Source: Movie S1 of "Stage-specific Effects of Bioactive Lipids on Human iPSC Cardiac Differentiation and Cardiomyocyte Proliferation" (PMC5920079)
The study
The authors turn human induced pluripotent stem cells (hiPSCs) into cardiomyocytes in culture with a chemically defined protocol (the GSK3β inhibitor CHIR99021, then the Wnt inhibitor Wnt-C59). They test what two bioactive lipids, S1P and LPA, do at different stages of differentiation and in the differentiated cells.

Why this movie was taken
It documents the differentiated cells used as starting material for the later experiments (day 30 or later according to the text; the exact day of this film is not given). The culture had been through glucose deprivation with lactate for 2 to 4 days, a metabolic selection for cardiomyocytes. No lipid treatment is mentioned for this movie. Single greyscale transmitted-light view (it looks like phase contrast, but this is not stated), with no fluorescent marker, 10x magnification. There is no scale bar or clock, and the frame interval is not given.

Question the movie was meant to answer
What do the cells look like and how do they behave after this selection; is there any movement in the culture, and if so, where and with what timing?

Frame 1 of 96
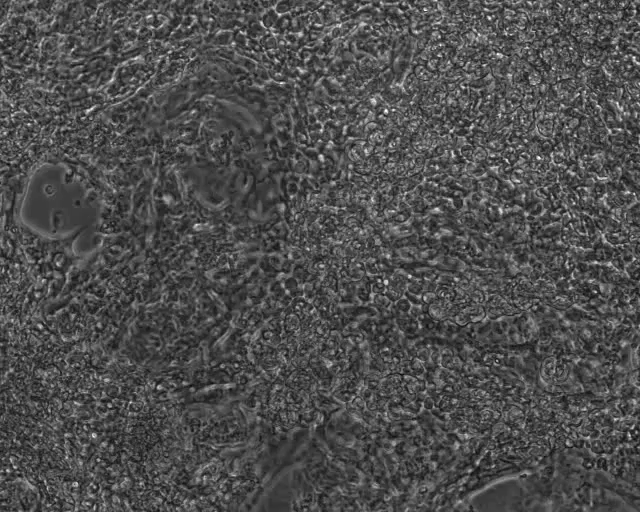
These hiPSC-derived cells should be a culture enriched for cardiomyocytes, because lactate without glucose favours cells that can convert lactate to pyruvate and oxidise it in their mitochondria, whereas most proliferating non-cardiac cells depend on glucose and die. In other work, such cardiomyocytes remain immature and beat without outside pacing: membrane currents and calcium cycling trigger action potentials, calcium enters and releases more from the sarcoplasmic reticulum, and sarcomeres shorten. Gap junctions pass excitation between neighbours, while adherens junctions and desmosomes transmit the force. The movie asks whether the selected cells contract, and whether they do so as isolated cells, separate patches or one coupled sheet.

At this moment the cells form a dense, nearly continuous and probably multilayered layer, with small, closely packed cells over much of the field and elongated cells or strands bordering smoother areas. Cell-free-looking gaps interrupt the layer; they could mark where non-cardiac cells were lost, or where the sheet pulled back under its own tension. The few bright, rounded bodies may be dead or detaching cells, so the layer has largely survived selection. Without a marker, cell identity and purity cannot be read here, and a single frame cannot tell whether the sheet is relaxed or contracting.

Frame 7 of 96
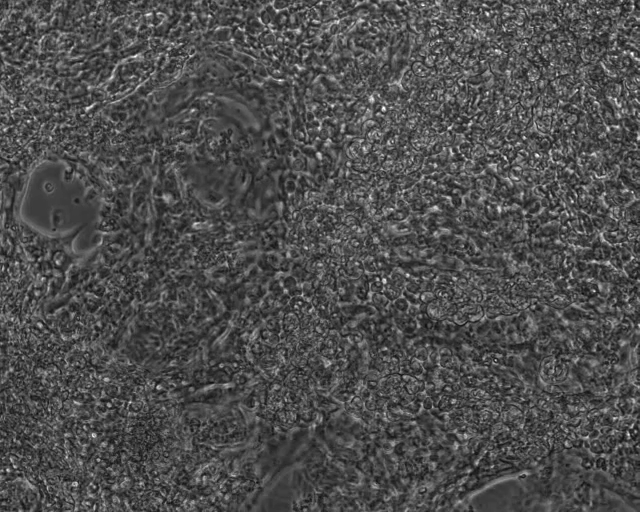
The cell layer is already in motion as the film opens, and it is being stretched. The packed cells well above the spindle-shaped strand move smoothly away from it, gaining speed and covering about a third of a small cell's width. The upper gap's rim and enclosed particles move the same way by a little less, the scalloped patch below the strand by less again, and the margin of the large lower gap hardly at all. This gradient spreads the packed cells apart and rules out simple stage drift.

Cells that lengthen while they move are probably being pulled, perhaps by cardiomyocytes shortening beyond the upper border of the view, or are relaxing after an earlier contraction. In a model of coupled hiPSC-derived cardiomyocytes, cells with more calcium shorten while their weaker neighbours are stretched (PMC9299844). Adherens junctions and desmosomes would transmit such a pull. No cell visibly migrates, divides or detaches. A return and a repeat would distinguish beating from slow creep.

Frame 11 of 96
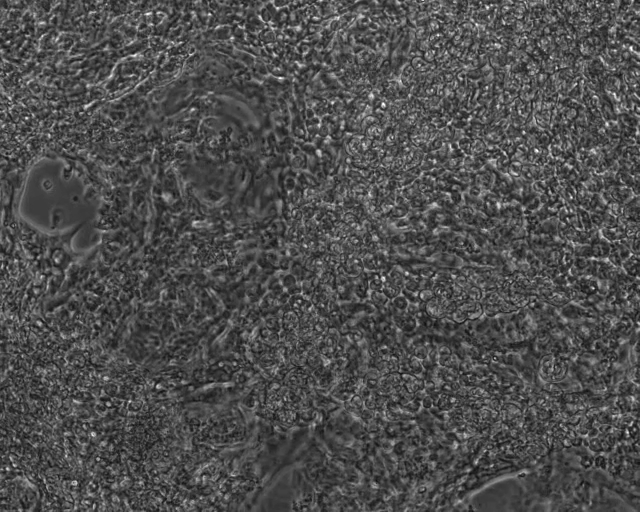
The cardiomyocyte layer is still being drawn out, faster than before. The packed cells far above the spindle-shaped strand have moved about half a small cell's width further and are close to one cell width from where they were near the start. The cells just above the strand and the strand itself follow less, the scalloped patch less again, and the edge of the large lower gap hardly changes. The upper gap lengthens slightly, because its upper rim and particles move further than its lower lobe.

The local area of the packed region keeps growing, so these cells are lengthening rather than visibly shortening. Shared, graded motion over most of the layer shows that junctions and matrix join it mechanically. The likeliest source of the pull is contraction outside the view, on the side the cells are moving toward, although lengthening of relaxing cells could add to it. Gap junctions may also synchronise the cells, but mechanical coupling alone could give this pattern. No return has occurred yet, so a full beat remains unshown.

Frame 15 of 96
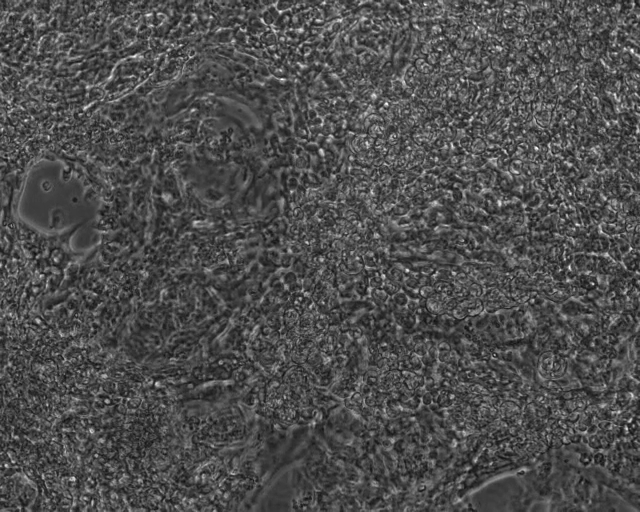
The cardiomyocyte layer now reverses, and it does so in sequence. The packed cells farthest above the spindle-shaped strand reach their greatest displacement around frame 12, about one small cell's width, and are moving back fast by frame 15. The upper gap's upper rim turns almost together with them. The strand is only just turning, while the scalloped patch and the cells below it are still moving outward, so neighbouring parts of one sheet travel in opposite directions.

The upper packed region therefore loses area quickly, by far the fastest deformation so far. Two processes could do this. The visible cardiomyocytes may now be contracting, with calcium-activated cross-bridges pulling the lagging lower cells upward while the upper ones are drawn back. Alternatively, cells beyond the border may have relaxed, as SERCA and the sodium-calcium exchanger cleared calcium, letting stretched junctions and titin recoil the sheet. Fast shortening after slow lengthening fits active contraction better, because cardiac shortening is usually quicker than relaxation, but movement alone does not decide it.

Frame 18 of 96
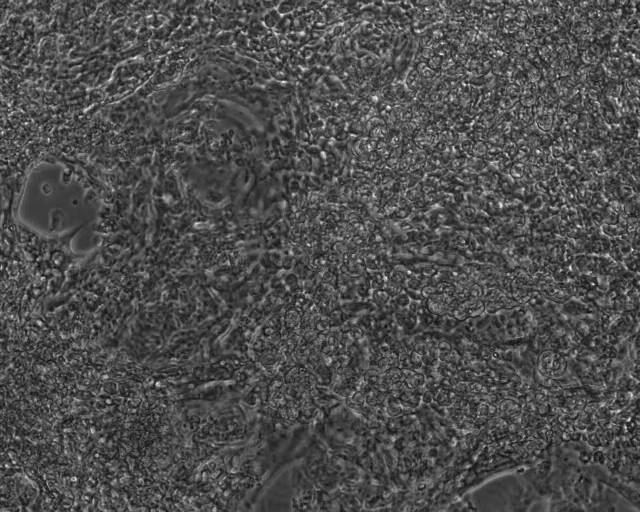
The layer is in its fastest movement so far, returning to where it came from. Between frames 15 and 18 the packed cells far above the spindle-shaped strand move back by more than a third of a small cell's width, quickly at first and then more slowly. The upper gap shortens toward its starting shape. The scalloped patch has begun to return, and cells below it turn around frame 17. The rim of the large lower gap moves outward until about frame 18, by a third of a cell's width or more, so it is attached to the moving sheet and not fixed.

The area loss has passed from the upper packed cells to those around and below the scalloped patch about three frames later. A contraction spreading through the sheet could produce this travelling band, with calcium release and cross-bridge attachment arriving later in the lower cells. A recoil passed on slowly through viscoelastic junctions and matrix would look the same. Out and back in one coordinated sweep is now shown; a repeat is still needed to call it a rhythm.

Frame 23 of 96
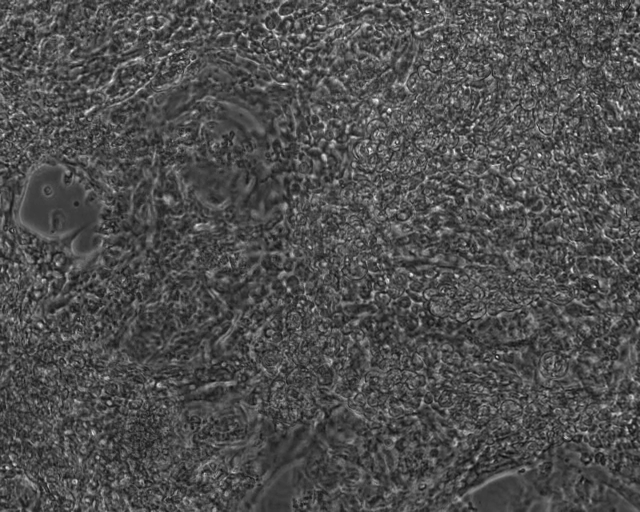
The cardiomyocyte layer is settling back, with no second contraction. The packed cells far above the spindle-shaped strand have almost reached their resting position and slow steadily, while the scalloped patch, the cells below it and the rim of the large lower gap are still returning, all in the same direction. Each part of the sheet slows in the order in which it reversed.

The upper packed region has just passed its most compact state, and its cells begin to lengthen again while the lower cells are still losing area. If the fast return was contraction, the upper cardiomyocytes are now starting to relax: in such cells SERCA and the sodium-calcium exchanger remove calcium, cross-bridges detach and elastic elements re-lengthen the sarcomeres. If it was passive recoil, this is its slow viscous tail. The delay of the lower cells fits either later activation or slow mechanical transfer. The upper gap is almost back to its earlier shape.

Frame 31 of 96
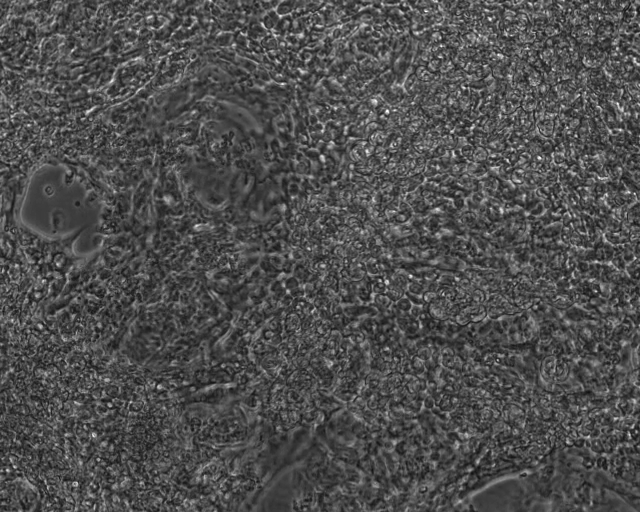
The cardiomyocyte layer comes to its turning point, the nearest it gets to rest. The packed cells far above the spindle-shaped strand hardly move, but the scalloped patch and the large lower gap's rim still travel back by a quarter to a third of a small cell's width before they slow around frames 29 to 31. By then the cells farthest from the strand have already begun to edge outward again, so there is no moment at which the whole sheet is still.

The packed cells have been regaining area throughout, slowly and steadily. Relaxing cardiomyocytes would do this as calcium is cleared and titin, junctions and matrix restore their length; stretched cells on a viscous matrix would do much the same. The upper gap keeps its resting shape. The layer shows no sign of a weak, held contraction here: what appears as creep is the late end of the return in the lower cells. Whether the new outward movement grows into another sweep will show if the motion repeats.

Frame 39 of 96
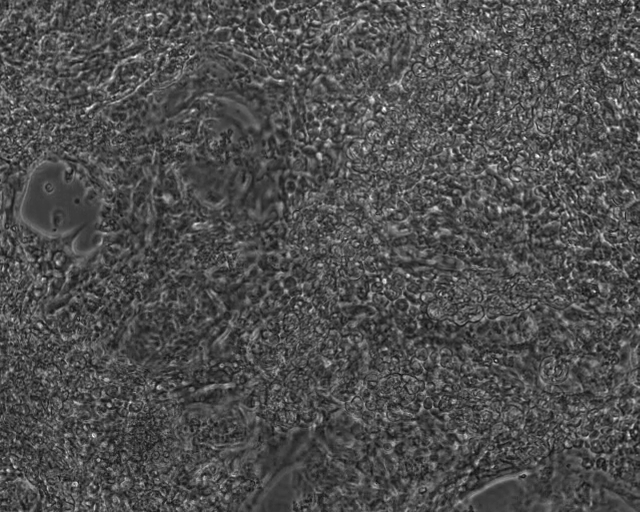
The cardiomyocyte layer is being drawn out again, and so repeats its first movement. The packed cells far above the spindle-shaped strand accelerate smoothly away from it by more than a third of a small cell's width, without any sudden step. The strand and scalloped patch follow by less, at first mostly sideways along the strand, and the large lower gap's rim by only a small fraction. The upper gap lengthens slightly. At frame 39 the layer has almost exactly the form it had at frame 6, about 33 frames earlier.

A repeat in the same cells, direction and order is strong evidence for spontaneous beating rather than creep or drift. The visible cells are lengthening in this phase, so either they are relaxing after their own contraction or cardiomyocytes beyond the upper border are starting to shorten and pull them. A gradual, accelerating stretch is unlike the abrupt start expected if an action potential had just triggered calcium release in these cells themselves. Their own activation, if it comes, should appear as a rapid loss of area.

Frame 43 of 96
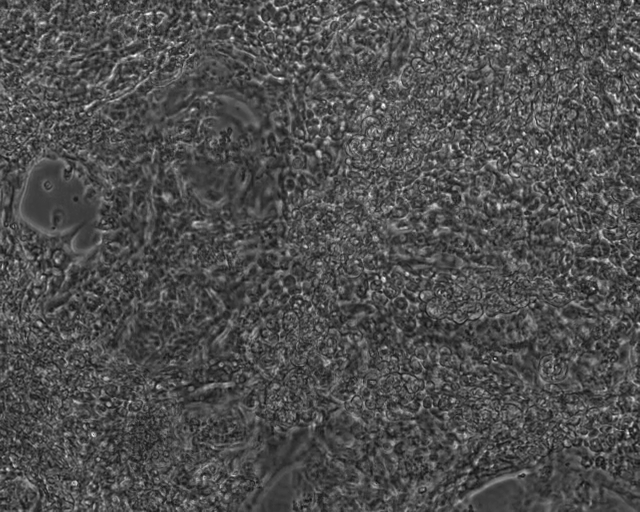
The cardiomyocyte layer is still being stretched, now at close to its fastest outward speed. Cells far above the spindle-shaped strand move away from it by almost half a small cell's width. Cells beside the strand follow by much less, and those below it and at the large lower gap barely move. The upper gap lengthens, because its upper rim and particles outrun the lower lobe. The packed cells between the two ends gain area accordingly.

This gradient is what a pull from beyond the upper border would produce in a sheet joined by junctions and matrix and held back by attachment to the dish. The lower cells may be better anchored, non-contractile or simply farther from the source. Relaxing cardiomyocytes could yield more easily to the pull, since few cross-bridges would resist it. The frame matches frame 10 of the earlier sweep, when reversal of the farthest cells was about two frames away.

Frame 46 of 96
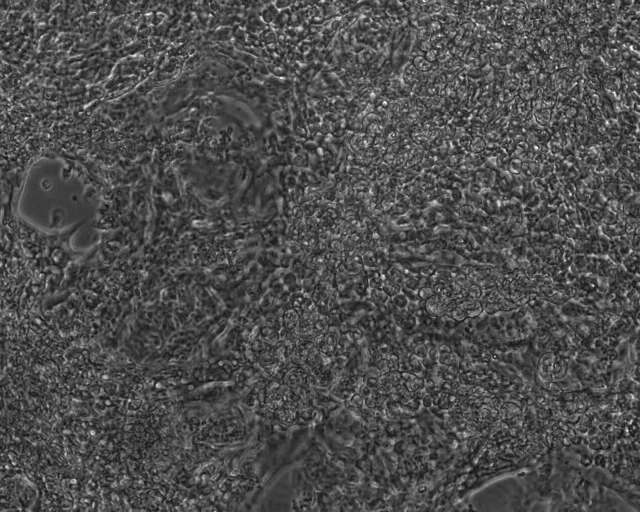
The cardiomyocyte layer reaches the end of its stretch and begins to turn. The packed cells farthest above the spindle-shaped strand peak around frame 45, about one small cell's width out, and are starting back by frame 46. The strand and the scalloped patch meanwhile accelerate outward, and the cells below them follow. The upper packed region has been losing area since about frame 44, while the lower cells are still being stretched.

Opposite movements at the two ends of the packed region mean that the cells between them are drawing together, as contracting cardiomyocytes would. A spreading action potential and calcium release could start this in the upper cells first, pulling the slower lower cells up toward them. A late passive transfer of the earlier pull would also carry the strand outward, and release of tension above would send the upper cells back. The order is the same as at frames 11 to 14, so the delayed movement of the strand is a repeatable property of this sheet.

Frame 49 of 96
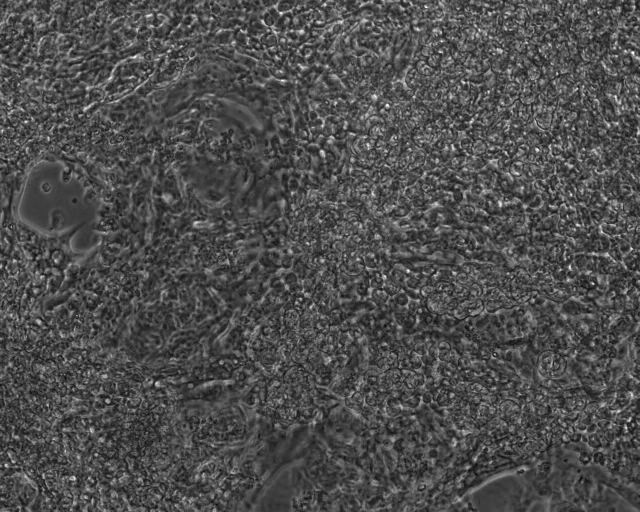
The cardiomyocyte layer is in its fast phase, with the upper part returning and the lower part still going out. The packed cells far above the spindle-shaped strand rush back by about half a small cell's width. The cells nearer the strand turn a frame or so later, the strand at about frame 47 and the scalloped patch at about 48, while the rim of the large lower gap is carried outward by about a sixth of a cell's width. The upper gap shortens back toward its resting shape.

The upper packed cells lose area three times faster than they gained it, and the band of fastest loss moves down the sheet. In cardiomyocytes, calcium-triggered shortening is usually faster than re-lengthening, so I favour active contraction of the visible cells in this phase, after a pre-stretch by cells that contracted earlier beyond the border. Rapid elastic recoil after those cells let go remains possible. The same sequence ran around frames 13 to 16, so the second beat repeats the first in form as well as timing.

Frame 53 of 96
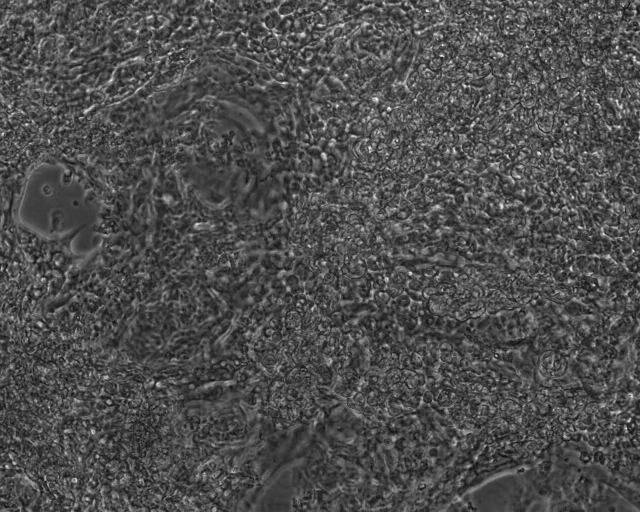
The cardiomyocyte layer is now returning as a whole, and slowing from the top downward. The packed cells far above the spindle-shaped strand cover another third of a small cell's width and are nearly back. The strand and scalloped patch return clearly, and the cells below them turn by about frame 50. The large lower gap's rim reaches its greatest displacement around frame 51 and only then starts back, some six frames after the farthest cells turned.

The packed region approaches its most compact state, as near the end of a contraction, while the lower cells are still losing area. If these cells have been shortening, their calcium should soon be falling and force with it; if the sheet is recoiling, its stored tension is running out. Six frames are nearly a fifth of the cycle. That is long for an impulse crossing a small field unless conduction is poor, so slow mechanical transfer through junctions and matrix probably contributes to the delay.

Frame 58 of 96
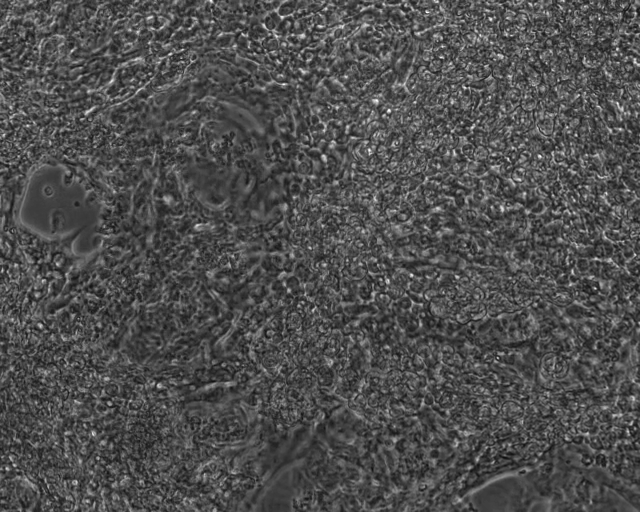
The cardiomyocyte layer is in the slow end of its return, with no new activation. The packed cells far above the spindle-shaped strand are almost at their resting position. The scalloped patch and the rim of the large lower gap still come back by about a fifth of a small cell's width each, slowing as they do. The upper gap has already regained its resting shape.

The packed cells have passed their most compact state and are beginning to regain area, slowly. After a contraction this would be relaxation: SERCA and the sodium-calcium exchanger clear calcium, cross-bridges let go, and titin, junctions and matrix restore length. In this reading the sheet keeps moving because the lower cells are re-positioned later than the upper ones, not because any cell is still being activated. The same slow end followed the first fast phase around frames 20 to 25. With the frame interval unknown, its duration cannot be compared with a normal relaxation time.

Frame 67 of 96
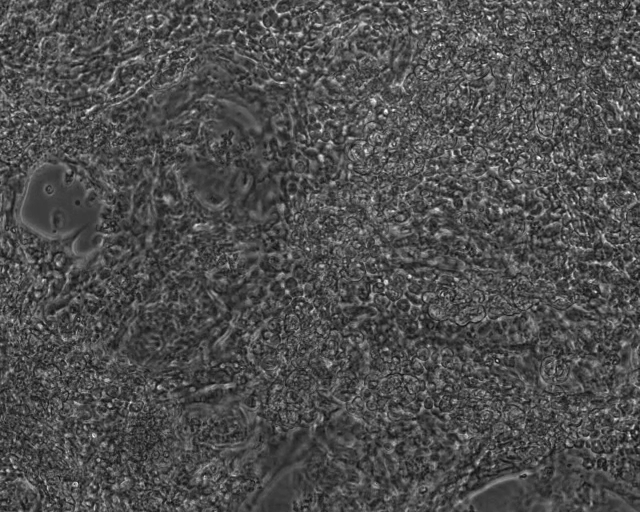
The cardiomyocyte layer passes through its turning point and begins a new outward stretch. The scalloped patch and the rim of the large lower gap finish returning by about frame 63, when every part of the sheet is back within a very small fraction of a cell's width of its position at frame 30. The packed cells far above the spindle-shaped strand have by then started outward, and by frame 67 they have moved about a tenth of a cell's width. The patch also shifts slightly, mostly along the strand.

The exact return shows that the deformation is elastic over a beat: junctions, matrix and cytoskeleton restore the cells' positions, and no slippage or migration accumulates. The packed cells continue to lengthen smoothly through the turn, as relaxing cardiomyocytes would while the next pull begins to build. The membranes are probably depolarising toward the next action potential, but nothing here reports it. I see no separate contraction of the scalloped patch; its edge stays equally sharp.

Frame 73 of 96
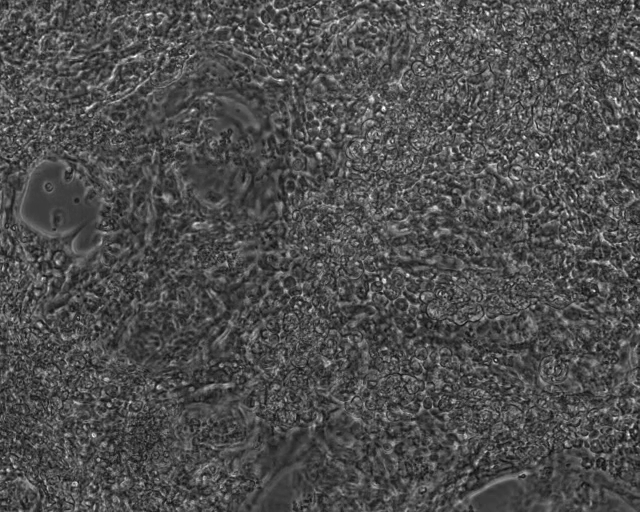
The cardiomyocyte layer is stretching for the third time, gradually and with rising speed. The packed cells far above the spindle-shaped strand move out by more than a third of a small cell's width. The scalloped patch follows by less, and the large lower gap's rim hardly at all. The upper gap lengthens slightly as its upper rim outruns its lower lobe. The cells in between gain area, as in both earlier sweeps.

Frame 73 almost matches frames 40 and 7, so the layer repeats every 33 frames or so. That regularity fits a spontaneous pacemaker within the culture driving coupled cardiomyocytes, though its site cannot be seen. In immature hiPSC-derived cardiomyocytes, inward currents and spontaneous calcium release can bring the membrane back to threshold at regular intervals. The visible cells are lengthening here, so this is the pre-stretch before the fast phase and not the onset of their own shortening. The pull probably comes from beyond the upper border.

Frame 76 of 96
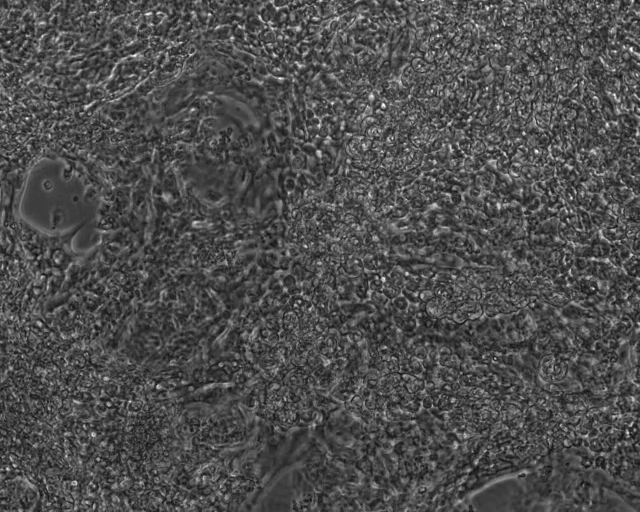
The cardiomyocyte layer is being stretched faster than a few frames ago, not slower. The packed cells well above the spindle-shaped strand move a further third or more of a small cell's width away from it. Cells beside the strand and in the scalloped patch move less, and the large lower gap's edge barely follows. The upper gap approaches its greatest length, only a few per cent above rest.

The packed cells are near their largest area of the cycle. In this state cardiomyocyte sarcomeres would be lengthened, and in heart muscle generally such stretch raises the force of the next contraction, so a pre-stretch may make the following shortening stronger. That is a guess here, because force is not measured. The stretch continues to build smoothly, as it did before the two earlier reversals, and no reversal has appeared yet. The pull probably arises in cells beyond the upper border, with junctions and matrix carrying it into view.

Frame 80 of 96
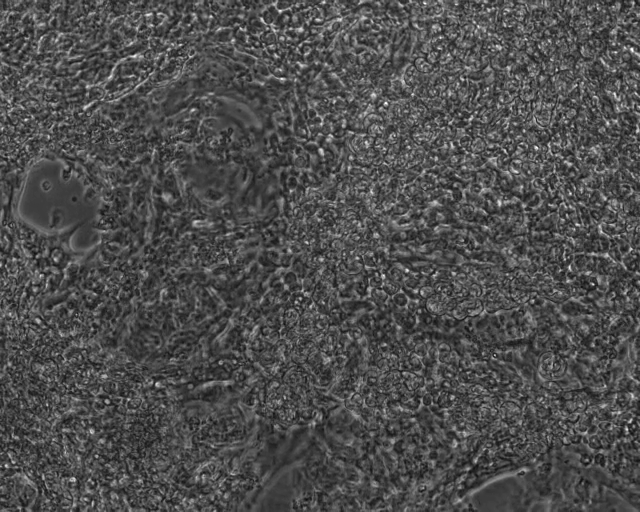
The cardiomyocyte layer turns for the third time, and the reversal again starts far above the spindle-shaped strand. The packed cells there peak around frame 78, about one small cell's width out, and are returning quickly by frame 80. The cells nearer the strand turn around frame 79. The strand is just turning at frame 80, and the scalloped patch and cells below it still move outward, at close to their fastest. The large lower gap's rim has begun to follow them.

The packed cells between these opposed movements lose area rapidly, the clearest sign of shortening in view. Active contraction of these cardiomyocytes would draw the upper cells back and the lower cells up at the same time. Recoil above combined with a late passive pull below could also do it. Three repeats of this order, upper cells first and lower cells later, show a stable pattern of activation or of mechanical coupling, and not chance differences between cells.

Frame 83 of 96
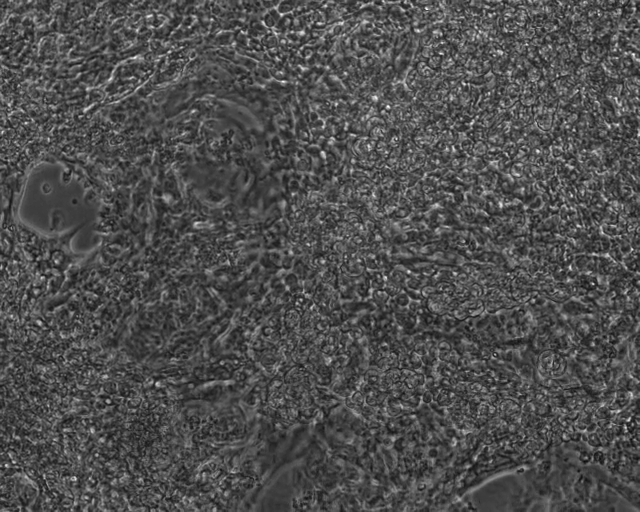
The cardiomyocyte layer is in the fast phase of its third beat. The packed cells farthest above the spindle-shaped strand move back by almost half a small cell's width, continuing a return that began around frame 78. Cells closer to the strand return by progressively less, the strand is starting back, and the scalloped patch turns at about frame 81. The cells below follow a frame later, while the large lower gap's rim is still carried outward. The upper gap shortens to near its resting length.

Area loss has now reached the cells below the patch, about three frames after the upper ones. The layer shortens in about a third of the cycle and re-lengthens in the other two thirds. That asymmetry favours this fast phase as contraction of the visible cells, with calcium clearance and re-lengthening filling the longer remainder. Elastic recoil from a pull outside the view is not excluded, since no calcium or force is recorded.

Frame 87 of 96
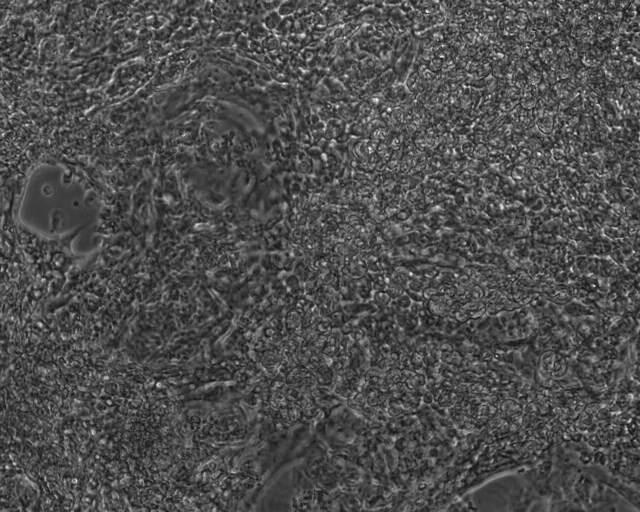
The cardiomyocyte layer is slowing toward rest, again from the upper cells downward. The packed cells far above the spindle-shaped strand return by another quarter of a small cell's width and are nearly in place. The strand and scalloped patch return clearly, by somewhat less. The rim of the large lower gap is displaced most around frame 84 and has only just started back, about six frames behind the farthest cells.

The packed region passes through its most compact state around frames 85 and 86 and begins to lengthen. If the fast phase was contraction, calcium removal and cross-bridge detachment now let titin, junctions and matrix re-extend these cells; lingering calcium or a viscous matrix would slow that. In other hiPSC-cardiomyocyte sheets on rigid plastic, contraction traces differ between regions although their action potentials match (PMC9299844). The late lower cells therefore need not be excited late. Movement alone cannot separate the two causes.

